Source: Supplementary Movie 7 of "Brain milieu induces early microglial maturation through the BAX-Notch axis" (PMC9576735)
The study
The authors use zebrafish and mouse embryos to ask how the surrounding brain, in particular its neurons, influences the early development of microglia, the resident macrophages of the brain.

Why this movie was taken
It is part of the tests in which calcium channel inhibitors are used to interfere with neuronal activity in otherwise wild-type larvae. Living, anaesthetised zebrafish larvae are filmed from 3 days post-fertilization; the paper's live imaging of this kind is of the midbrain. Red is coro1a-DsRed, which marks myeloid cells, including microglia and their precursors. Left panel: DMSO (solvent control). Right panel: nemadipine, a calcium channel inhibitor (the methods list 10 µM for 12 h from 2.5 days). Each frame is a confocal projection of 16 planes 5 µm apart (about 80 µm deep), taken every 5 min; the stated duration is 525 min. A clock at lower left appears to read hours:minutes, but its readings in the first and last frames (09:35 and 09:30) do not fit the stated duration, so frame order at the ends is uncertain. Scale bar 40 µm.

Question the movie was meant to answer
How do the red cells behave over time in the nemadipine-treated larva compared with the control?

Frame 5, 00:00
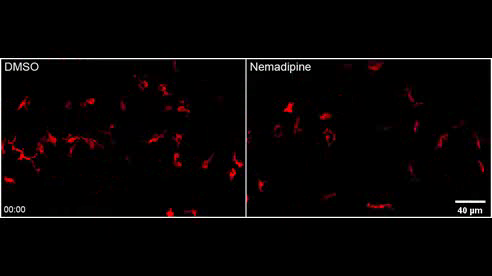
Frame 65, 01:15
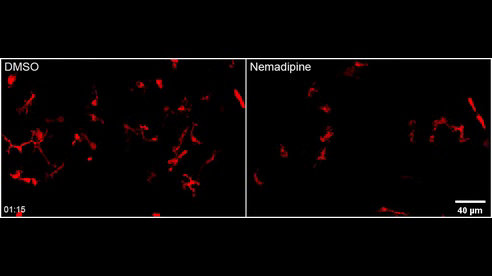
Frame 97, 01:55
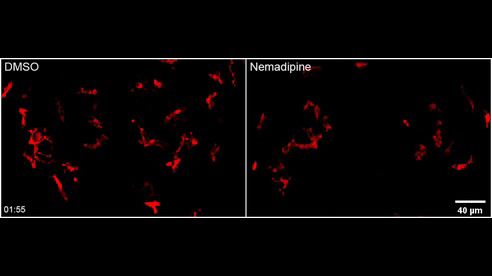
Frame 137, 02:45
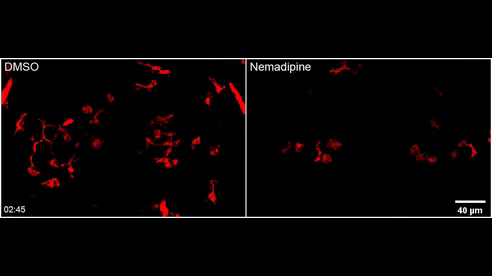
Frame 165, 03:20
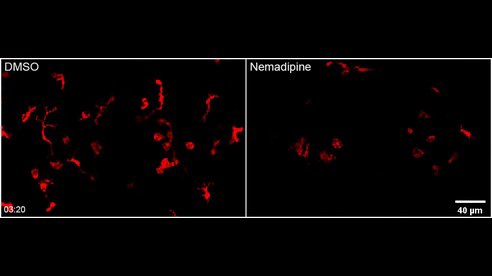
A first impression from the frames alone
Rounding up is uncoupled from settling under nemadipine. From about 02:45 most treated coro1a-DsRed cells are compact and several are ring-like, much as in the control, yet they keep changing place. In the notes' measurements, compact cells still lie near a starting site after 30 min in 65% of control cases and 34% of treated ones. If rounding marks maturation, these cells have adopted the shape without the stationary behaviour. Shape and anchorage may therefore be separately controlled, with only anchorage (adhesion, target retention or a neuronal stop signal) sensitive to L-type calcium entry. That mechanism is inference: there is one larva per condition, and the drug may act on the macrophages directly.

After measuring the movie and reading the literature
Rounded brain macrophages stay restless under calcium-channel blocker
In one fish larva given a calcium-channel blocker, about half of the macrophages were rounded, as in the one control larva, but the rounded ones moved about one and a half times as fast on average; rounding still slowed them, so shape and settling look loosened rather than separated.

Four tests the claim needs could not be run here: a maturation marker in the same cells, 3D tracks, more nemadipine larvae, and a macrophage-only or neuron-only block. The result concerns one treated and one control larva.

Pre-microglia enter the zebrafish midbrain as long, fast cells; by 3 days most have rounded, gained apoeb and nearly stopped. The question is whether nemadipine separates rounding from stopping.

The observation holds. After 02:45 the compact share is 51% in each larva, with similar ring-like fractions. Thirty minutes later a compact starting site still holds a cell in 69% of about 1,030 control starts and 47% of 586 treated ones. Chance correction, dimming the control and splitting by half or time leave the gap. Compact steps average 0.38 v 0.61 um/min on 49 and 29 tracks, without shared drift.

'Uncoupled' goes too far. About half of treated compact windows (52% of 337, v 79% of 704 control) stay within 8 um. Cells compact throughout differ by 2.7 um in 30 min, a quarter of a cell diameter. Rounding still slows treated cells (0.61 v 1.11 um/min), and noncompact treated cells are faster than control too. However, the excess is larger in compact cells (1.6-fold v 1.2-fold), so settling may be partly weakened. I favour generally raised motility with weaker slowing, in probably immature cells. Immaturity is inferred from other larvae, in which nemadipine removes most apoeb and neutral red signal. A mere delay fits poorly: treated cells round no later, their compact speed rises again after hour six, and persistence falls while the control's rises.

Replication is the main limit. No other opened movie contains nemadipine. Two 3-day wild-type controls differ 1.6-fold in compact displacement, as much as treated from control. The authors' speed plot points the same way with nine and six cells.

The paper reports the motility increase and calls it similar to the bax mutant, without splitting by shape. By its plots nemadipine cells are intermediate (about 0.6 v 1.5 um/min), but my tracking of the bax panel gave only about 0.6, so I do not rest on that ranking. Rounded cells lacking apoeb already appear in the paper, and rounded, mobile microglia in tau-expressing larvae. What remains new is small: a shape-split measurement in one larva. Cause, drug target and the anchorage mechanism are untested.

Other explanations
(a) True uncoupling with only anchorage calcium-sensitive: about 15%. For: equal compact share, 1.6x v 1.2x excess, 22% of 224 big treated steps compact at both ends v 9% of 288 control. Against: rounding still slows treated cells; noncompact cells are faster too; 52% of treated compact windows stay within 8 um; difference is 2.7 um in always-compact cells.
(b) Larva-to-larva variation: about 25%. Two wild-type 3 dpf controls differ in compact net30 2.8 v 4.5 um, 1.6-fold, as much as treated v control (different scale and field). For a drug effect: Fig. S6k, 9 v 6 cells; number of fish not stated in its legend.
(c) Dimness, density, projection, drift or label swaps as whole cause: about 10%. Dimming, chance and neighbour controls leave the gap; depth motion and swaps are not excluded.
(d) Direct drug action on macrophages, altered blood flow or general health: compatible with all of these, untested. Exposure was 12 h from 2.5 dpf; whether drug remained during filming was not found.

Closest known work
Nearest: PMC9576735 (opened), the source: same excess motility, same loss of markers, and amoeboid apoeb-negative cells after PAC-1. Left as new: only the split of nemadipine motility by cell shape, in one larva. PMC6855094 (opened, passages): tau-expressing neurons make zebrafish microglia amoeboid-like and highly mobile, where controls are ramified and almost immobile; same rounded-but-mobile combination, different cause and starting shape. Seen as search abstracts only: PMC8501082 (ameboid tectal microglia), PMC9386030 (dock8, reduced macrophage motility), PMC7183139 (L-type blockers and microglial activation). Eight searches found no paper on motility of rounded microglia under an L-type blocker in zebrafish; that is weak evidence of absence.

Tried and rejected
Phase-correlation drift unreliable at long lags; neighbour displacement used instead. In a check the both-compact class was empty through a coding error (boolean addition); its step-speed rows are not used and were recomputed; its always-compact windows are unaffected. Brightness, threshold, chance, half-panel and time-third controls did not remove the gap. Ring index and size gave no clear shape difference. Simple delay was considered and disfavoured by the time course. Movie 1 bax and 2 dpf panels had too few compact cells (1-10 steps), and Movie 3 net displacements depend on threshold. My first version called the always-compact difference half a cell width; it is about a quarter.

